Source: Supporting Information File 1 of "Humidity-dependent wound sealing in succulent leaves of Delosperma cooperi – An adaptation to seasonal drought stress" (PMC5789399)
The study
The authors injure leaves of the ice plant Delosperma cooperi, a succulent from semi-arid South Africa, and follow them for about 55 min under different relative air humidities or with a water droplet on the wound. They also study leaf anatomy and tissue mechanics.

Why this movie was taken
It is the example of a transversal cut in dry air (about 20% relative humidity, r. h. in the label). The upper side of a leaf on a potted plant was cut with a razor blade, deep enough to reach the inner parenchyma. Colour images were taken through a dissecting microscope every 30 s; no stain or fluorescent marker is mentioned. Single side view, leaf tip at right, cut on the upper edge near the middle. The authors track three points: near the leaf base, close to the injury and at the tip. Dark marks are visible on the leaf; the text does not explain them. The printed clock runs from 0.0 to 51.5 min. No scale bar.

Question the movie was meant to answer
What, if anything, happens to the cut and to the position and shape of the leaf over time in dry air?

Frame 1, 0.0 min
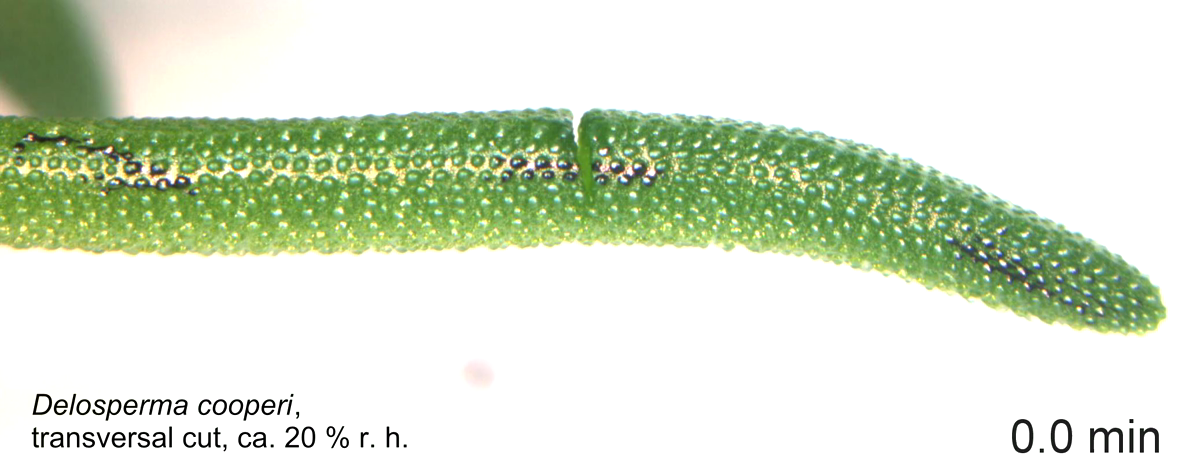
This succulent leaf is a pressurised water store. Its epidermis bears swollen bladder cells, seen here as glistening beads over the whole surface. Beneath it, leaves of this species have a green photosynthetic layer, a net of vascular bundles, thin-walled water-storing parenchyma and a central vascular strand (PMC7460835). Turgor in the parenchyma pushes outward against the stretched epidermis and vascular tissue, and that balance holds the leaf stiff and sets its curvature. The cuticle normally limits evaporation.

The razor cut breaks both the water seal and the mechanical balance on the upper side. It is a narrow, sharp-edged notch that runs down the flank through roughly two thirds to three quarters of the visible thickness, so it should reach the inner parenchyma and may reach the central strand; only a thin lower strip still joins the two halves. In air at about 20% humidity, exposed cells should lose water quickly. The test is whether the resulting local loss of turgor and volume, together with released tissue tension, moves the wound edges or the whole leaf.

At the start the leaf looks turgid, with plump bladder cells and no obvious wilting or shrinkage. The part beyond the cut already curves down, away from the wounded side; without a pre-cut frame, how much the injury contributed is unknown. The dark patches near base, wound and tip match the tracked points, so they are probably applied ink rather than damaged tissue.

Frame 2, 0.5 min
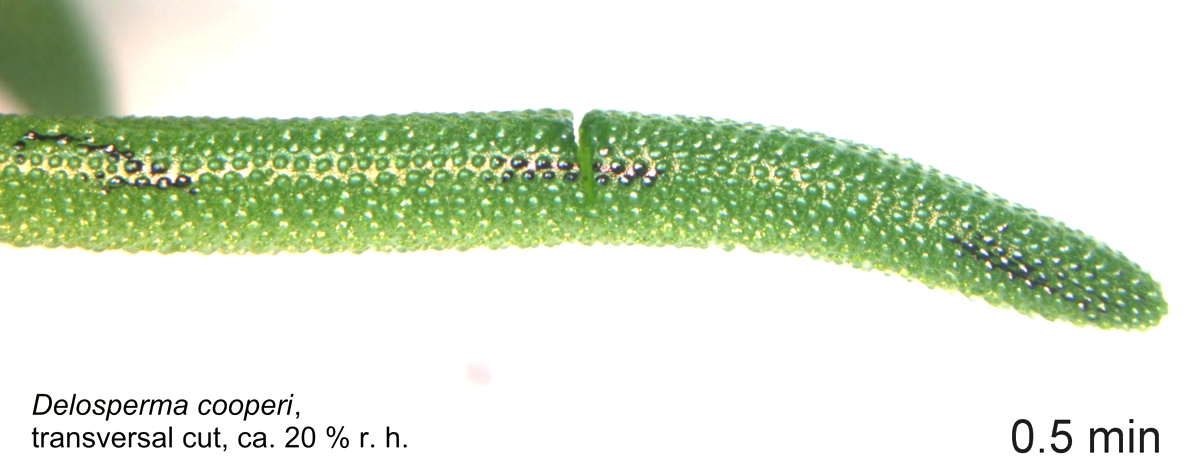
The leaf makes one small jerk in the first half minute, and most of it lies away from the wound. The tip rises by about 3% of the leaf thickness and moves slightly outward, and the base mark also rises a little, while the tissue on both sides of the cut stays level or sinks very slightly. The outer leaf beyond its middle turns up by nearly 1°, but the tissue just past the notch hardly turns, so the cut is not yet acting as a hinge.

This pattern does not fit shortening of the wounded side at the cut. A leaf settling after being handled and cut, or movement of the whole plant, explains it more simply, especially as a neighbouring leaf in the background shifts in the same step. Release of stored tissue stress by the blade may contribute; thirty seconds cannot separate these.

The notch shows no narrowing, and the bladder cells remain plump, so there is no sign of general wilting. Continued lifting centred on the wound would be needed to show a wound-driven response.

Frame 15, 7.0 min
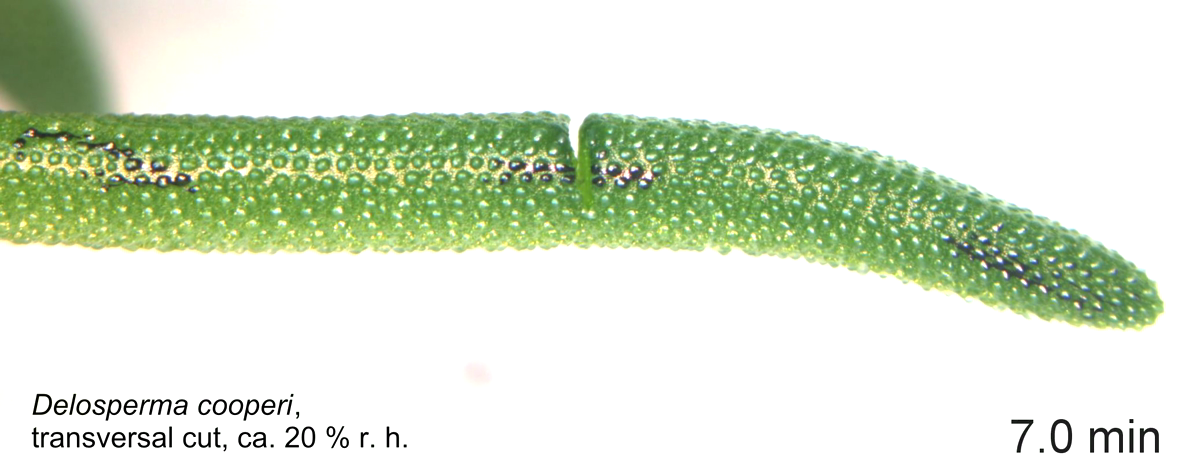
The wound opens. The notch mouth roughly doubles in width over these minutes, quickest in the first 4 min or so, and stays wide, while the cut faces come into view deeper in the notch. Around it the tissue sinks by about 2% of the leaf thickness as the base mark rises by about as much, so the basal half tilts slightly down toward the cut. The tip stays nearly level until it starts to creep up at about 6–7 min; there is no clear bending toward the wound.

Opening is what released pre-stress should do. In this species the epidermis and vascular tissue are held in tension by compressed, turgid parenchyma, and in earlier work incisions opened for the first three to five minutes while the wound edges rolled in (PMC7460835). Here the ink marks on the two sides of the cut come slightly closer together even as the gap widens, so the tissue bordering the faces is probably contracting or curling away from the gap.

The distance from base mark to wound also shortens by about half a percent, perhaps through early water loss, though slight turning out of the viewing plane is an alternative. Bladder cells still look plump, so any water loss is probably confined near the cut faces.

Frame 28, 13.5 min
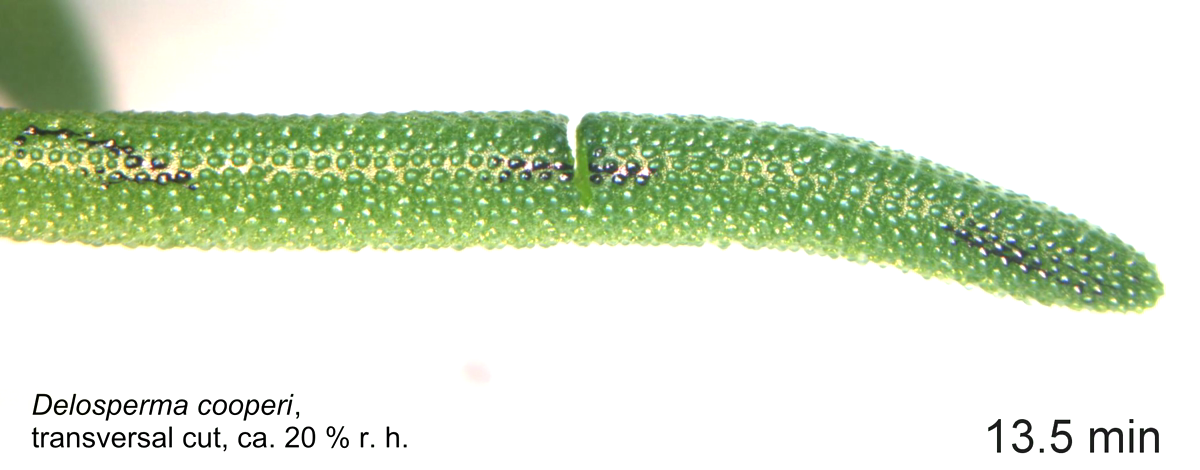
The leaf is now bending toward its wounded side. The tip rises by about 13% of the leaf thickness, starting slowly near 7 min and getting faster throughout. The base mark and the tissue beside the cut rise by only about 2% each, so the basal half is merely carried up a little, probably by movement of the leaf base or plant, without bending toward the wound. Everything beyond the notch turns by a similar 1.5–2°, so the outer part swings up as a nearly rigid piece about the thin strip of intact lower tissue.

This reverses the opening phase. A sustained, accelerating lift is not what fading handling recovery or elastic recoil would give, so shortening on the wounded side is more likely. Exposed parenchyma is probably losing water, turgor and volume, drawing in the upper side while the intact lower side stays long and acts as the hinge. Slow relaxation of tissue stresses could contribute; this movie alone cannot separate them.

The notch has stopped widening but is still open, with no clear narrowing; so small a rotation would close it very little. Bladder cells beyond the cut remain plump, so the leaf is bending without general wilting.

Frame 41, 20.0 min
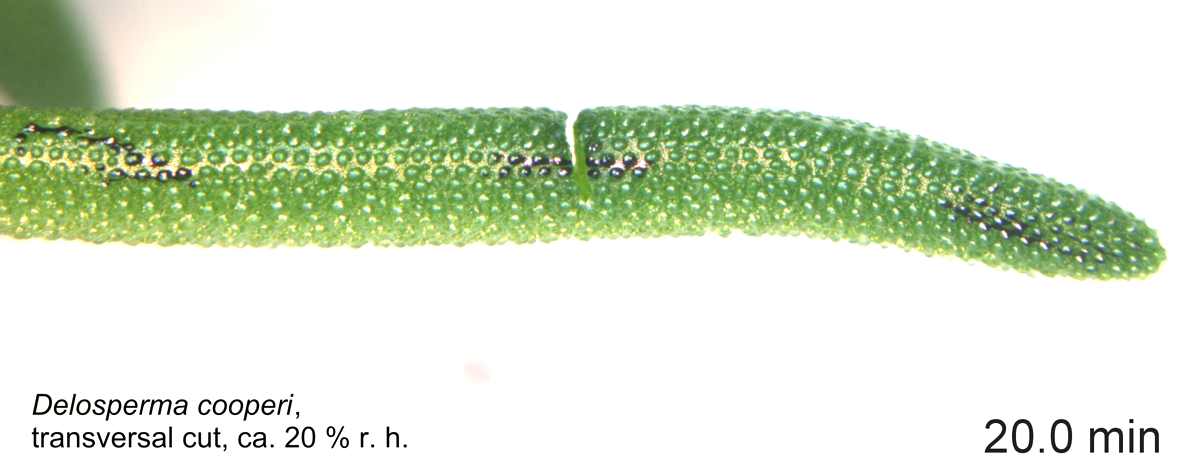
The leaf bends toward its injured side at an increasing pace. The tip climbs by about a quarter of the leaf thickness without pausing or reversing, half again to twice as fast at the end of the interval as at its start, so its original droop is flattening. The tissue beside the cut rises far less and the base mark hardly moves, which again makes the wound region the main hinge. All parts beyond the notch turn by nearly the same 3°, including the tip, so the outer leaf still swings as an almost rigid piece.

Acceleration more than ten minutes after cutting argues against a simple decaying recoil. It fits water loss that spreads from the exposed faces into more of the parenchyma, with shrinkage on the upper side working against the still-turgid lower strip, though slow viscoelastic or poroelastic relaxation can also contribute.

The notch mouth now looks slightly narrower, as expected if bending swings the two faces together, but the wound remains wide open. The distal lip, at first a little lower than the basal one, has come up level with it as the outer leaf tilts. Bladder cells stay plump, giving no sign of general wilting.

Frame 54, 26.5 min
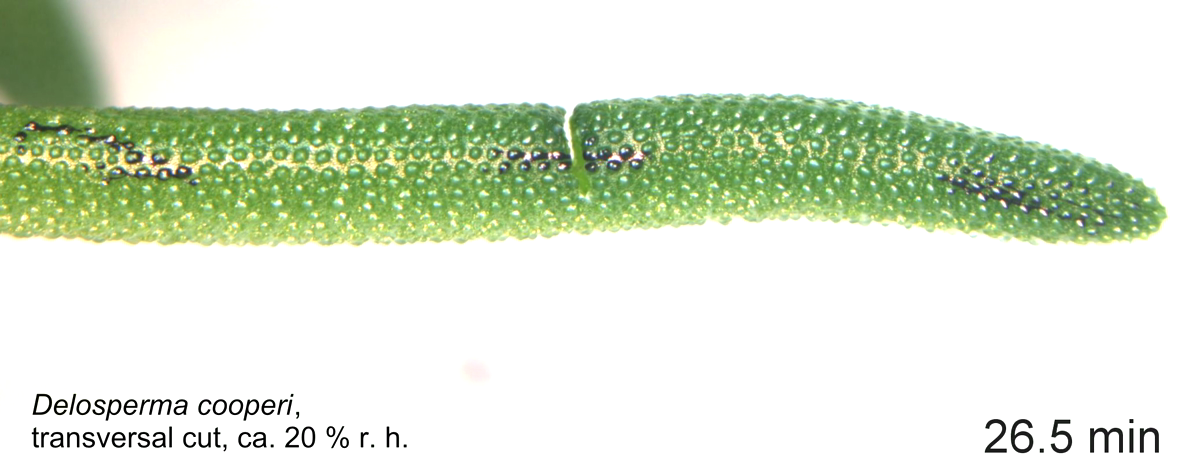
The leaf keeps folding toward its injured side, now at its fastest and with no sign of slowing. The tip climbs evenly by nearly a third of the leaf thickness, while the base mark rises very little and the tissue beside the cut only slightly more. The tissue just beyond the notch turns by nearly 3° and the tip by nearly 4°, so the wound remains the main hinge while the outer leaf adds a little curvature of its own. The wounded side is therefore probably shortening for some distance beyond the cut, not only at its faces.

An exhausted stress release should be decelerating by now, so the sustained pace fits continuing evaporation and shrinkage of exposed parenchyma better, although slow poroelastic water redistribution could also contribute. The intact lower tissue probably bends while keeping most of its length.

The wound faces are swinging together and the notch has lost roughly 40% of its widest opening, returning to about the width it had just after the cut, but a clear gap remains. Closer faces would probably reduce the evaporating surface, though sealing is not shown. Bladder cells remain plump, so general wilting is still not evident.

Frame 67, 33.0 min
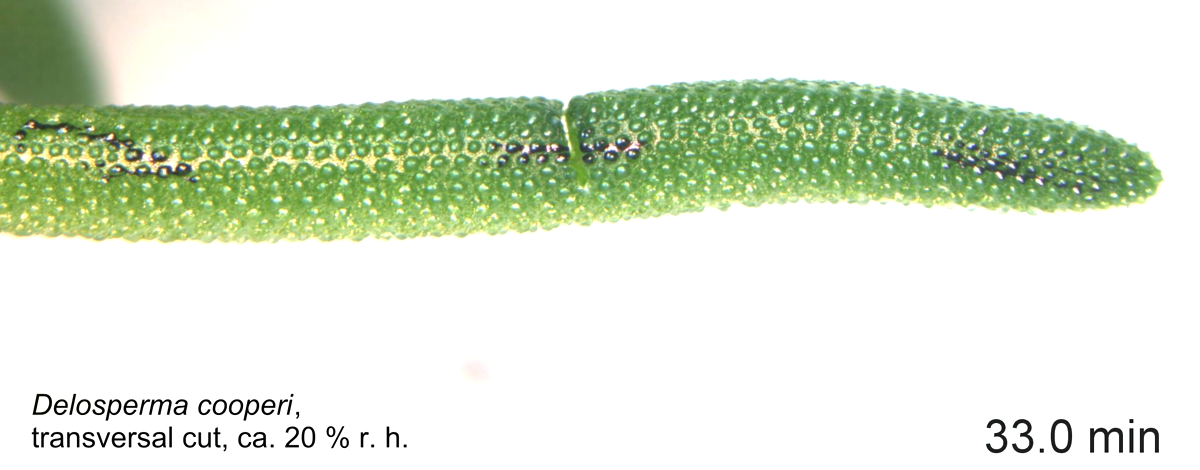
The wound is now closing visibly as the leaf folds toward its injured side. The tip keeps rising to the end of the interval without a plateau, the base mark is almost still, and the outer part again swings by only a couple of degrees. The faces converge over the intact lower tissue, and the lips almost meet at the upper edge, leaving a thin slit. The distal lip stands slightly higher than the basal one, so the edges meet unevenly.

The tip and its mark also creep toward the base, although swinging up from a droop should, if anything, carry them outward. Some axial shortening near the wound, probably from drying parenchyma, would explain this; slight out-of-plane turning could too.

The tissue beside the cut has risen as well, so the bend probably extends a little into the basal half. The narrower gap should slow evaporation, yet the motion continues, perhaps because tissue behind the faces is still losing or redistributing water. Bladder cells away from the wound stay plump.

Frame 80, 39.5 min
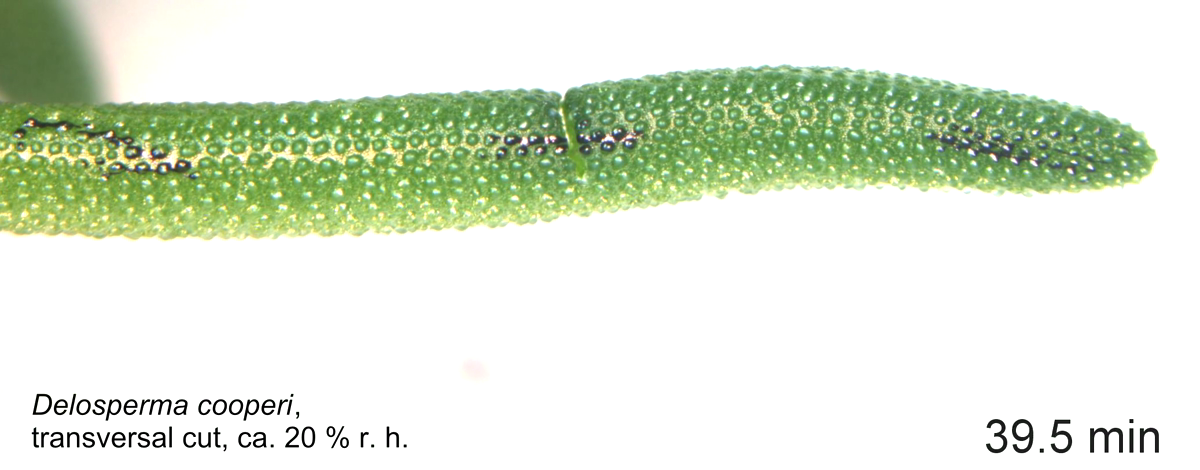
The leaf is still bending toward its injured side, but the movement is slowing clearly as the wound faces meet. The tip gains only about half as much as in the preceding interval, and its rate falls to roughly half by the end. The tissue beside the cut rises between two fifths and one half as much as the tip, the base mark much less. The tissue just beyond the notch turns by about 1.4°, and the part of the basal half nearest the wound by almost 1°, so the notch itself now contributes only a small share and the rest is spread through the basal half.

The slit has thinned further and its lips nearly touch, with the distal lip still slightly higher. Faces coming into contact should resist further folding at the hinge, while tissue behind them can still shorten as water drains toward the cut; this would explain both the slowing and the shift of bending into the basal half. Reduced evaporation through the narrow slit, or stress relaxation nearing its end, could also slow the motion.

The narrowed wound probably exposes less wet tissue to air, though the deepest part of the cut still shows its pale face and no seal is visible. Bladder cells toward the tip stay plump, so there is still no general wilting.

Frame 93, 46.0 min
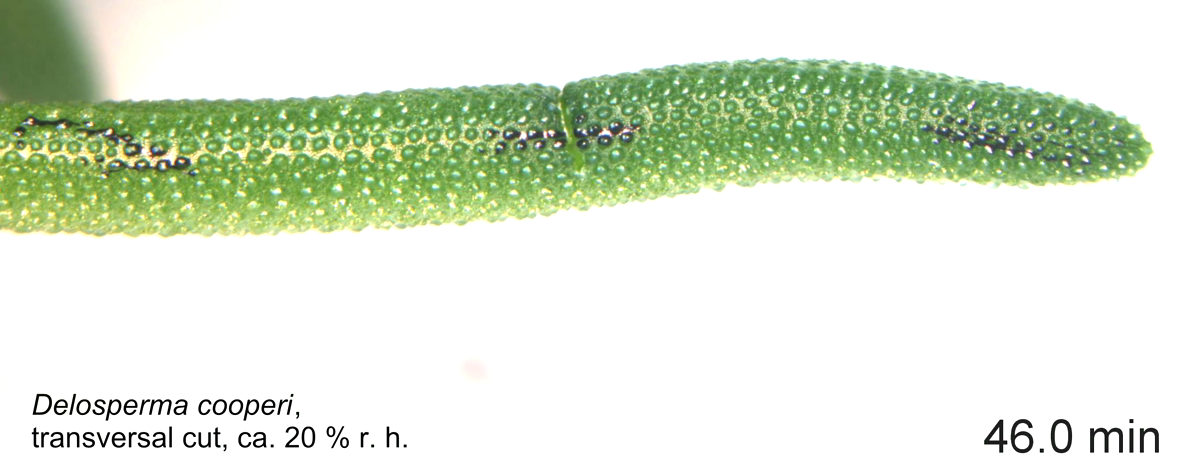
The leaf's folding at the wound has almost stopped. The tip rises only about 5% of the leaf thickness, its pace decaying through the interval to nearly nothing by about 45 min. The tissue beside the cut lifts nearly as much as the tip, and the base mark about two fifths as much. The outer leaf therefore turns very little, by half a degree or less, and most of the remaining rise is the basal half tilting and being carried up, in part probably by movement at the leaf base or of the plant.

The last daylight in the slit disappears and the lips touch or nearly touch, with the distal lip still slightly higher. Contact should block further rotation at the hinge, and less exposed surface should slow water loss, so a fading drive and a mechanical stop could both produce this ending. The deepest part of the cut still shows a narrow pale strip of its face, so closure is not complete on the flank and no seal is visible.

The tip also creeps a little toward the base, consistent with continued shortening of draining parenchyma, though out-of-plane turning remains possible. Bladder cells near the tip remain plump, so the outer leaf is not visibly wilting.

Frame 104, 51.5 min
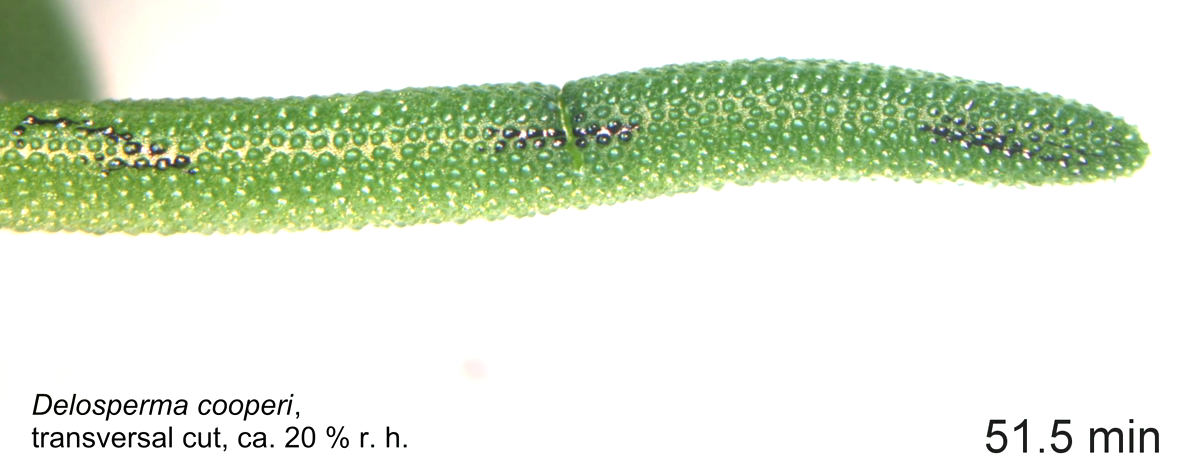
The leaf's folding has stopped. The tip holds its height through the interval and even sinks by a trace at the end, the angle across the wound is constant, and the tissue beside the cut rises no more than the base mark does, so that rise is the leaf being carried up and not further bending. The slowing seen at 46 min has become a plateau.

The upper slit remains a hairline with the distal lip slightly raised. Touching or nearly touching faces are probably limiting further rotation and shielding wet parenchyma from dry air, so the driving shrinkage and its room to act may have faded together. Stress relaxation reaching its end could also give this plateau.

The marks on the two sides of the cut still draw slightly closer and the outer leaf still shortens a little, while the distance from base mark to wound barely changes. This fits residual contraction of the tissue at the wound and beyond it, perhaps as water evens out, though out-of-plane turning remains possible. Bladder cells stay plump. By the end, bending has brought the upper wound edges together without general wilting, but the deepest part of the cut still shows a narrow pale strip of its face, and the movie does not show biological sealing.

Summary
The leaf works as a pressurised water store: swollen tissues push against stretched outer layers, and a deep cut on one side upsets that balance. After a small jerk within 0.5 min, the wound first opened, its gap about doubling by 7 min, while the tip stayed nearly level. From about 7 min the outer leaf swung toward the injured side, accelerating until about 20 min, steady and fastest to about 30 min, then slowing to a stop near 45 min. It turned 11–15° overall and raised the tip by about 1.2 leaf thicknesses. Most of the bending lay at the cut, with a thin strip of intact lower tissue as hinge; a few degrees were spread over the basal half and the outer leaf. The wound lips almost met by 33 min, and daylight through the slit vanished around 46 min, though a narrow pale strip of cut face stayed visible at the bottom. The base mark also rose slowly throughout, so part of the wound's lift is movement of the leaf base or plant. Release of stored tissue stress probably opened the cut, and water loss and shrinkage of parenchyma probably closed it; neither was measured here.

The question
The movie answers the visible part clearly. In dry air this leaf bent toward its cut and the wound nearly closed, after an opening phase: the notch is wider at 7.0 and 13.5 min than at 0.0, back to about its starting width at 26.5 min, almost shut at 39.5 min and a hairline at 51.5 min. The drooping tip rises most, the tissue beside the cut much less and the base least, while wound and tip draw toward the base. The cause is answered only partly. In the paper's other movie, a leaf whose cut lies under a water droplet does the opposite over the same time: its outer part turns about 4–5° down, away from the wound. That supports evaporation as the driver of closure, though it is one leaf and the droplet adds weight. Earlier work on this species reports an early opening of three to five minutes, bending toward a one-sided cut, and mainly hydraulic closure over about an hour (PMC7460835). A side view shows neither internal contact nor biological sealing.

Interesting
First, the wound opened before it closed, and sustained bending began only at about 7 min. Released pre-stress probably acts at once, while water loss must build up before it overcomes the opening. The delay is clear, its cause uncertain; tracking leaf mass, gap width and tip angle together at several humidities would test it.

Second, the distances from base mark to wound and from wound to tip mark shorten by about 2% and 3%, although straightening a droop should lengthen the outer one. Water may drain axially toward the cut from well beyond it. Confidence is moderate to low, because turning out of plane could mimic this and the droplet leaf also shortens by 1–2% beyond its wound; two-camera strain mapping with water-content measurements would decide.

Third, the distal lip starts slightly lower than the basal one, draws level at about 20 min and ends about 5% of the leaf thickness higher. Tilting of the outer leaf about its hinge could produce most of this mismatch, without unequal shrinkage, and it might leave a leak or weak joint. The step is fairly clear, its consequence a guess; sectioning closed wounds and measuring local evaporation would test it.

